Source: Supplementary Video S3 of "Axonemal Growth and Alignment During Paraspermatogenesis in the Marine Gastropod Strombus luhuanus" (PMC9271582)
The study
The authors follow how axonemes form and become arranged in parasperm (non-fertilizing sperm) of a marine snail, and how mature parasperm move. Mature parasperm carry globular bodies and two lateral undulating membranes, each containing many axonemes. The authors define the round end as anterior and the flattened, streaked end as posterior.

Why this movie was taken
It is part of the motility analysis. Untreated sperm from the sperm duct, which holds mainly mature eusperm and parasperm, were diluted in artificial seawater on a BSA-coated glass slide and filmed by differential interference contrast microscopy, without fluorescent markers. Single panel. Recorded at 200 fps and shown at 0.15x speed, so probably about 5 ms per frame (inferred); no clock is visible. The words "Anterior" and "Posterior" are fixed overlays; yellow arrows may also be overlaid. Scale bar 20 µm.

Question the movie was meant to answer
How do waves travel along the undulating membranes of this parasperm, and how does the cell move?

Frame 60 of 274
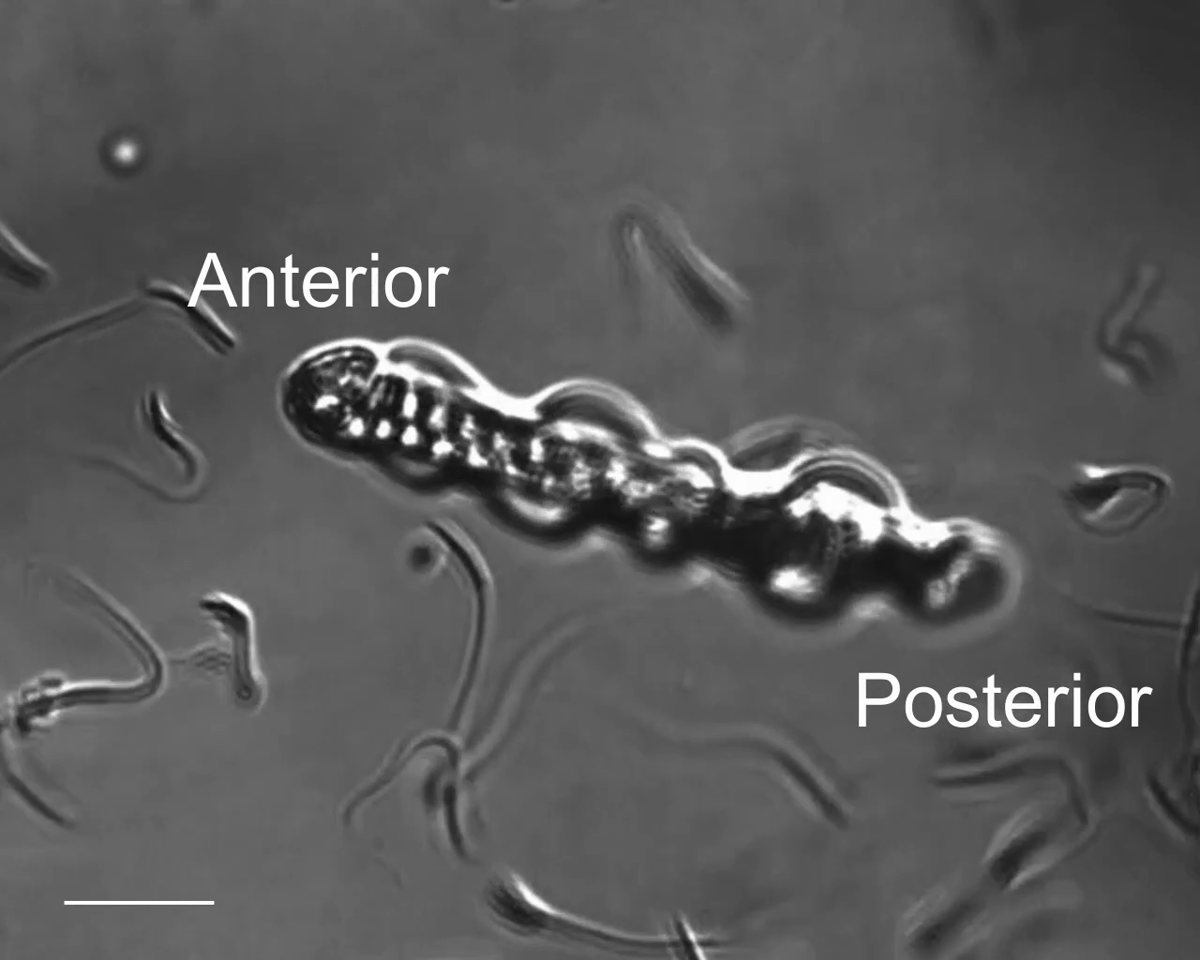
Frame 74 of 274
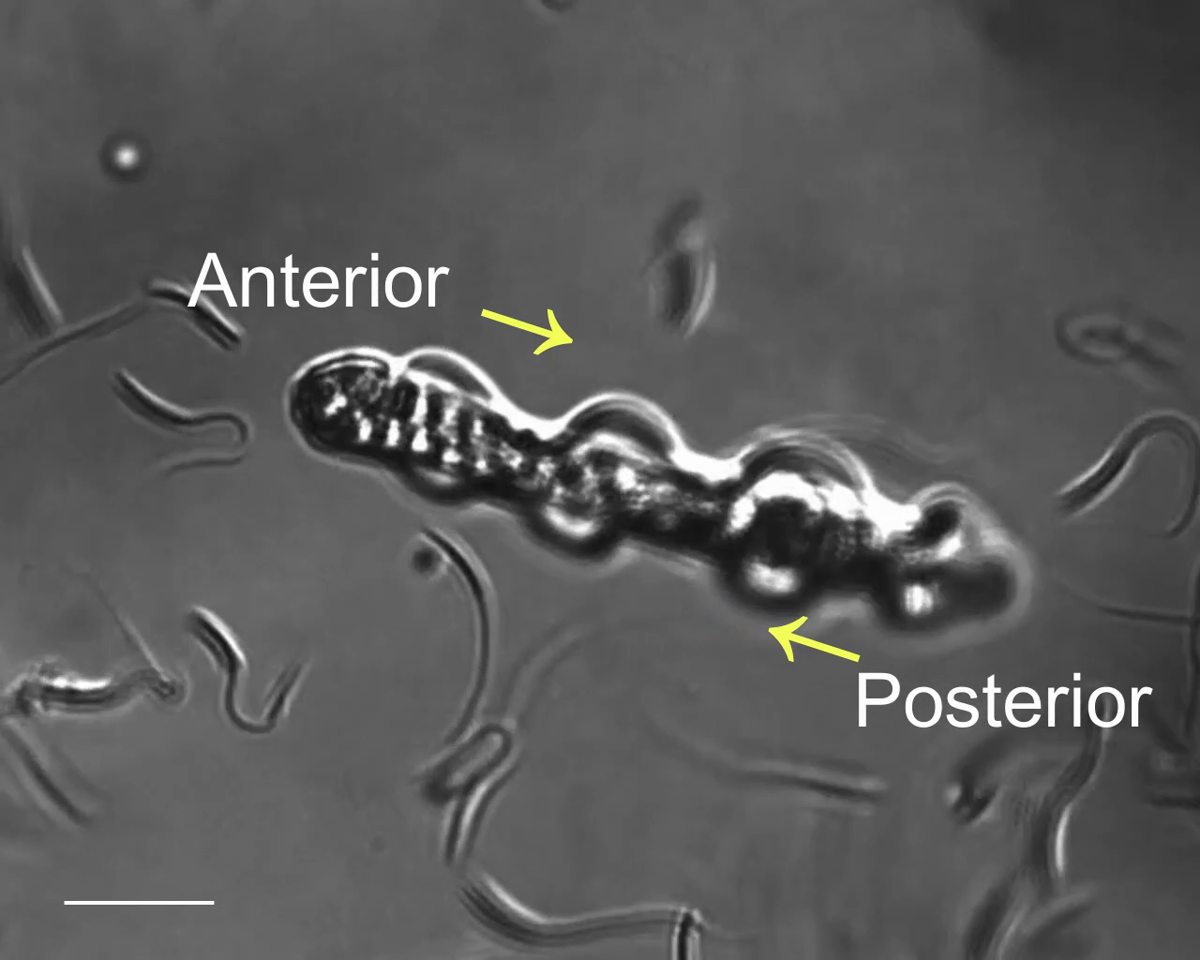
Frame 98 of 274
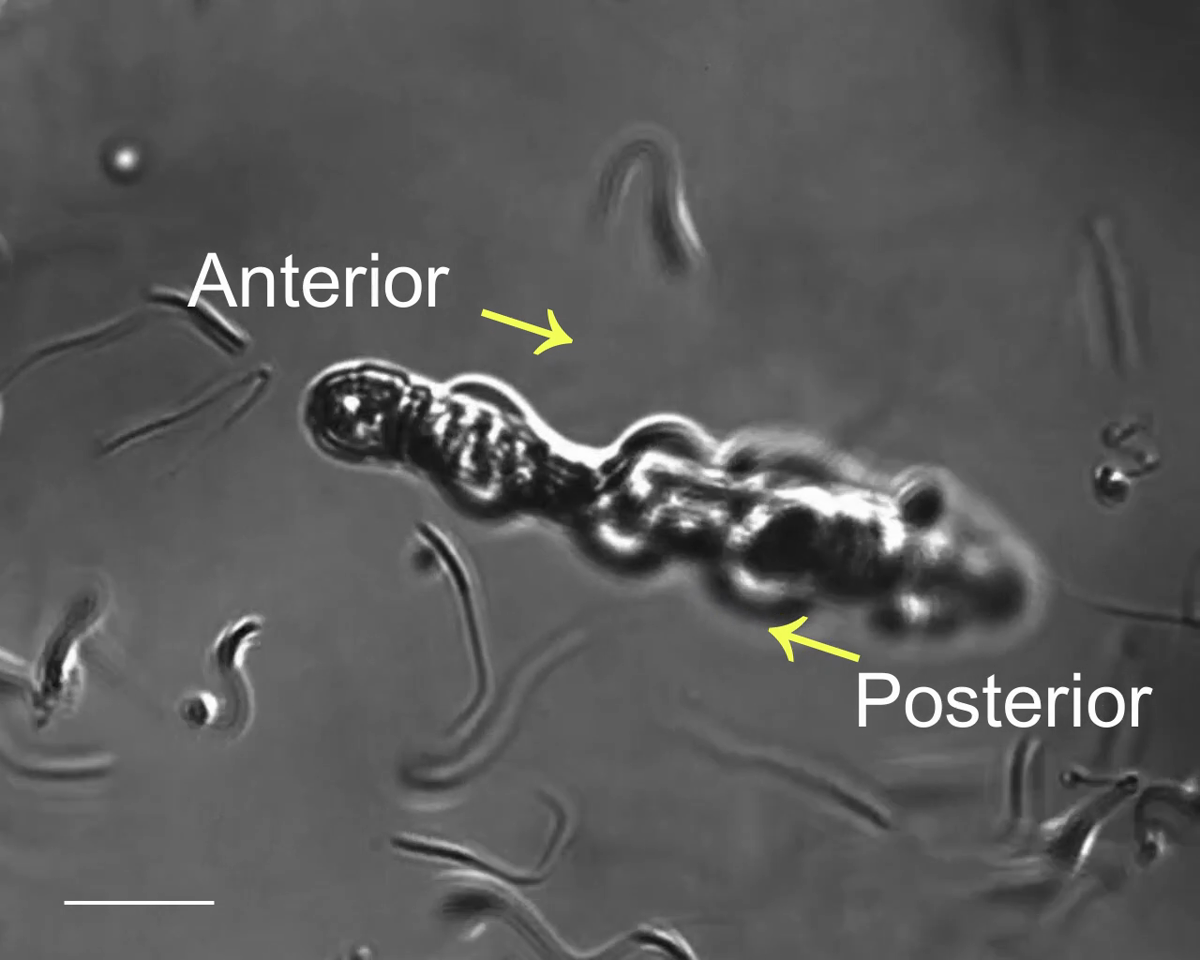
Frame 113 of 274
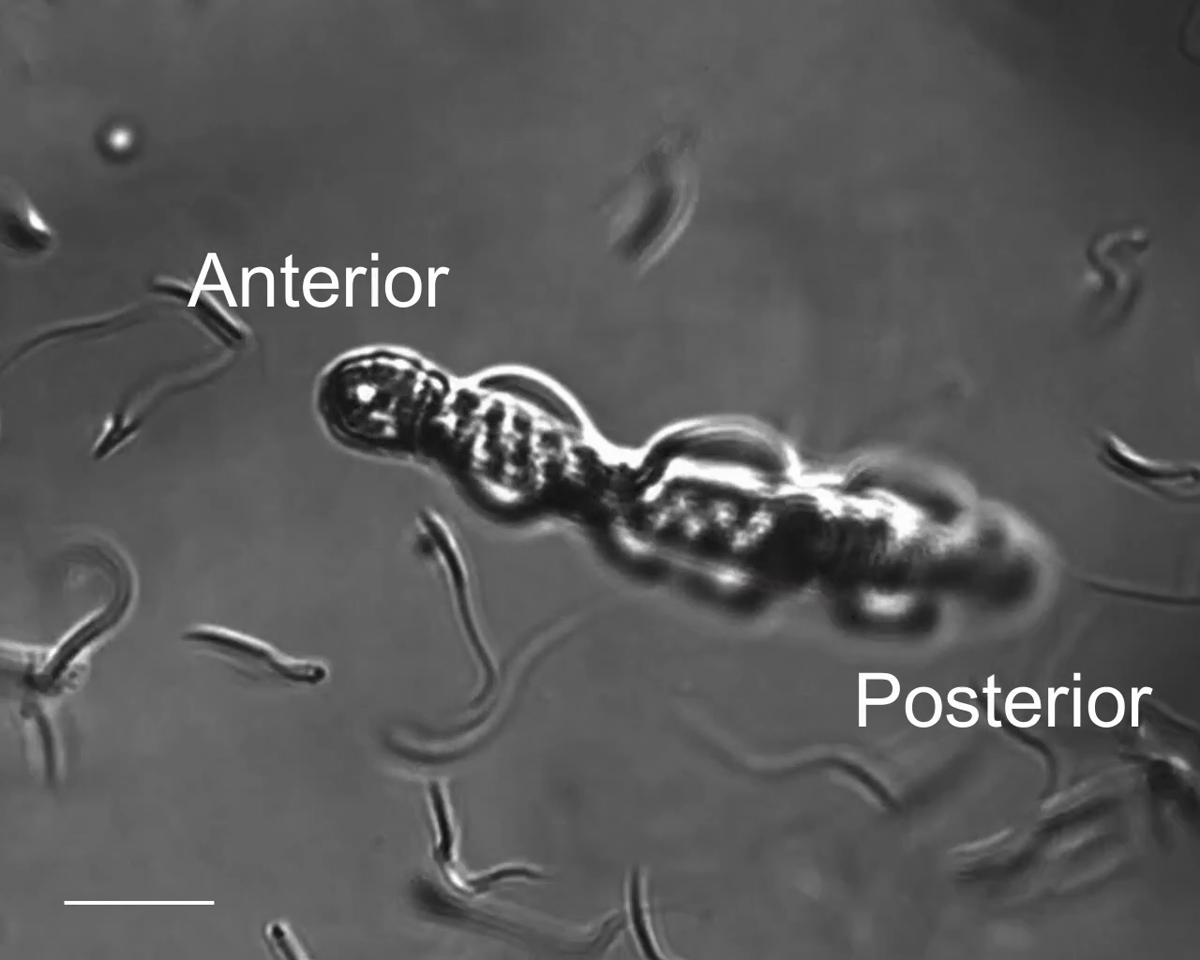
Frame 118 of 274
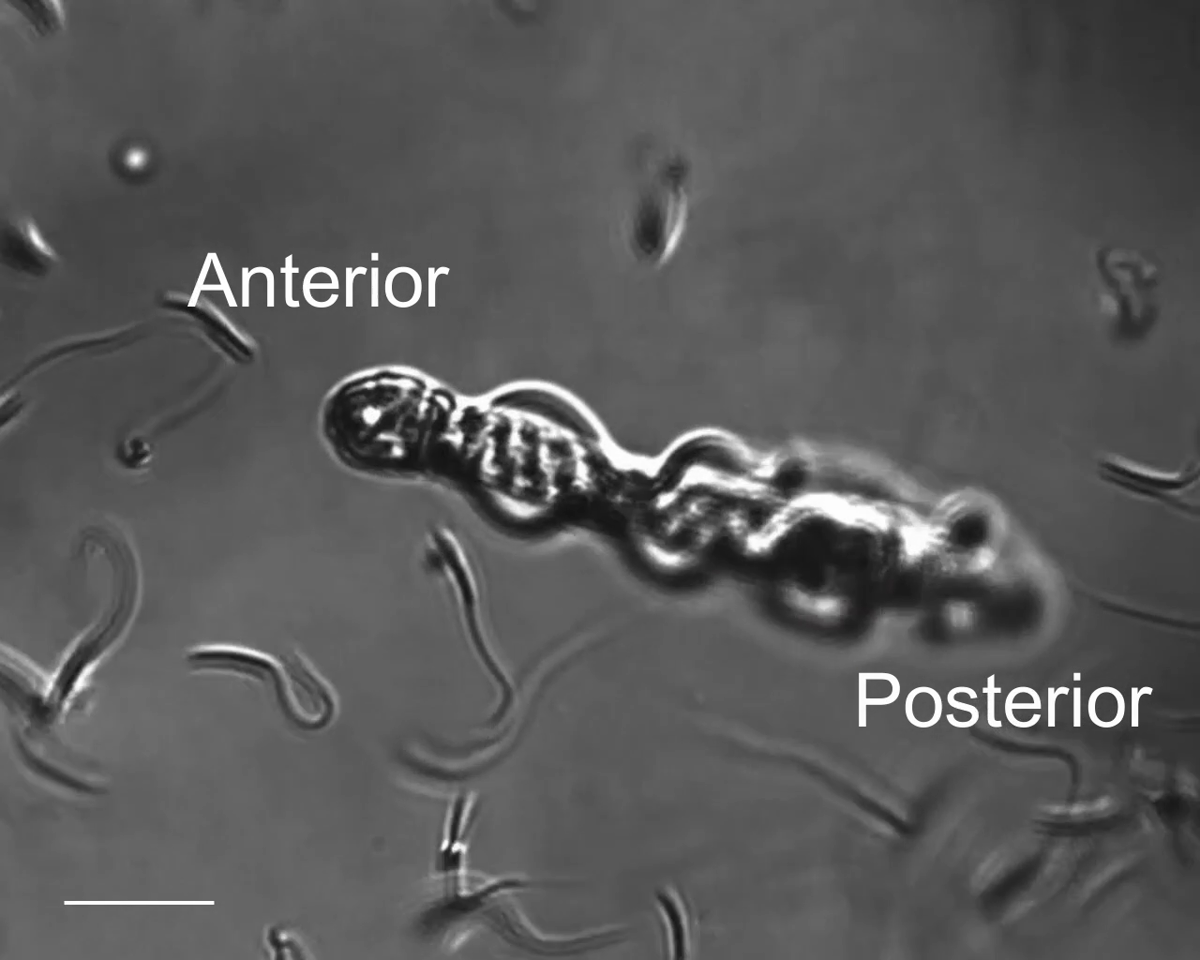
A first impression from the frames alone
One membrane carries two opposing wave systems about tenfold apart in frequency, with a meeting place that barely moves. Seen: posterior bends repeat about every 11 frames and run forward. Anterior bends arise about every 100 frames and run backward. Both lose their identity near mid-body throughout. The authors' arrows already mark the two directions, so the less explained part is the stable boundary. If the two systems were simply competing, the faster rhythm would be expected to entrain the slower one or invade its territory, yet slow bends keep arriving without pushing the boundary clearly back. Inference: the two halves may differ in dynein regulation, Ca2+ level, stiffness or axoneme number, or bent axonemes may block opposing bends.

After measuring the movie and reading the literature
Opposite waves meet mid-body on a snail sperm
In one filmed non-fertilizing snail sperm, fast waves from the rear and waves roughly ten times less frequent from the front run toward each other along both side membranes and meet near mid-body for most of a second or longer; why they meet there was not tested.

What was not tested comes first. One cell does this, for 1.37 s; no cause can be tested from these movies, and whether the fast rhythm entrains the slow one cannot be judged from two or three slow bends.

The first reader's observation holds in that cell. Fast bends start at the flattened posterior end and run forward; slow bends start near the round anterior end and run backward, on both membranes. The fast system runs at 17.9 Hz with 21 µm wavelength and 380 µm/s; other fits gave 400 on the lower and up to about 500 µm/s on the upper membrane. Slow bends travel at mostly 36-40 µm/s, about one per 100-130 frames by tracing. Automated extremum counts gave shorter intervals, so the ratio of 9-12 is approximate.

They meet about 50 µm behind the anterior tip. Fast energy falls about fourfold on the lower membrane within one 10-µm bin, to the level of a mirrored-direction control. Over frames 9-160 the boundary stays at 52 ± 2 µm on the lower membrane and 49-50 ± 3-4 µm on the upper. It does move, by about 7 µm on the lower side and more on the noisier upper side, and the sides do not move together. Later frames are weakened by defocus. Jitter of slow bends is whole-cell rocking.

The other movies narrow the explanation. The one all-fast cell in Video 2 has similar frequency, wavelength and speed, and its waves reach to about 20 µm, although they too weaken toward the anterior. The three all-slow cells in Video 1 show no clear fast system, and slow bends enter their posterior half. So in those four cells mid-body is not a barrier. I infer that two swimming modes share this cell and block each other, perhaps during a change of mode. A structural peculiarity or Ca2+ gradient in this cell remains open.

The source paper reports both directions and speeds for this cell and leaves the cause open; its sentence reverses the ends relative to its caption. Figures 5, 6 and 12 show no boundary. A later paper shows Ca2+ favours the backward mode and high K+ the forward mode, without mixed cells. The nearest known case is Leishmania, where one flagellum carries tip-to-base waves distally and lower-frequency base-to-tip waves proximally at once, neither passing a stalled bend. What remains new is a measured boundary in a multi-axoneme membrane, in one cell: real but modest.

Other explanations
1. Fixed structural boundary in this cell (axoneme number, stiffness, 9+0 stretches), about 20%. For: both membranes stop near the same place, 49-52 µm. Against: 1 Video 2 cell and 3 Video 1 cells carry waves past mid-body, but they are other cells. Test needed: EM or wave reversal in the same cell; not available.

2. Standing Ca2+ or other regulatory gradient along the cell, about 35%, compatible with the best explanation rather than exclusive of it. For: Ca2+ and ionophore set direction in bulk assays. No imaging; untested.

3. Anterior motion is a locked subharmonic of the fast beat, about 10%. Two or three slow bends cannot test it.

4. Each slow bend displaces the boundary, about 25% as a contributing effect. Lower-boundary maxima near frames 8 and 90 fell near slow crests at 6 and 83 (2 of 3); the crest near 152 met a minimum (1 of 3 against). Underpowered.

5. Optical artefact, below 5% for frames 1-160. The directional filter with a mirrored control finds the fast wave in Video 2 and S3 and no clear excess in Video 1; 11 frames per beat is well sampled. After frame 160 defocus matters.

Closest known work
Nearest: PMC7595685 (J Cell Sci 2020, Leishmania; passages opened). While switching, a single flagellum can carry base-to-tip waves proximally and tip-to-base waves distally at once; the base-to-tip waves are lower in frequency and neither passes a stalled/reversed bend. Same: slower base-to-tip rhythm, faster tip-to-base rhythm, a meeting place neither passes (here basal bodies are anterior, so slow = base-to-tip). Differs: one axoneme rather than membranes of about 140, and a described switching sequence. Left as new: measured frequencies and a boundary held for about 0.75 s on both membranes of one multi-axoneme cell.

PMC9271582 (source; opened): same cell, both directions and speeds; no boundary analysis found.

PMC13657279 (PLoS One 2026, same species; opened): Ca2+/K+ control of direction; cells classed as forward, backward or immotile, with no mixed class.

PMC5110981 (Leishmania cAMP reversal; passages opened): reversal of direction; coexistence not described in the passages read.

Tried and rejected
Outline-height kymographs by thresholded texture failed on the lower membrane and were dropped. The first boundary estimator wandered to 39 µm on the upper side; a 55-70 µm reference and several thresholds gave steadier, still gappy, upper values. On Video 2's upper side the estimator gave 35 ± 10 µm, which is unreliable because passing eusperm cross the band, and also partly reflects real anterior fading; its lower side gave 19.5 ± 5.1 µm. Left-right boundary correlation returned no value. Phase locking and boundary kicks by slow bends had too few events. Nine literature searches found no gastropod example beyond the source paper; the searches cover only openly licensed titles and abstracts, so older non-open work on opposing flagellar waves could have been missed.

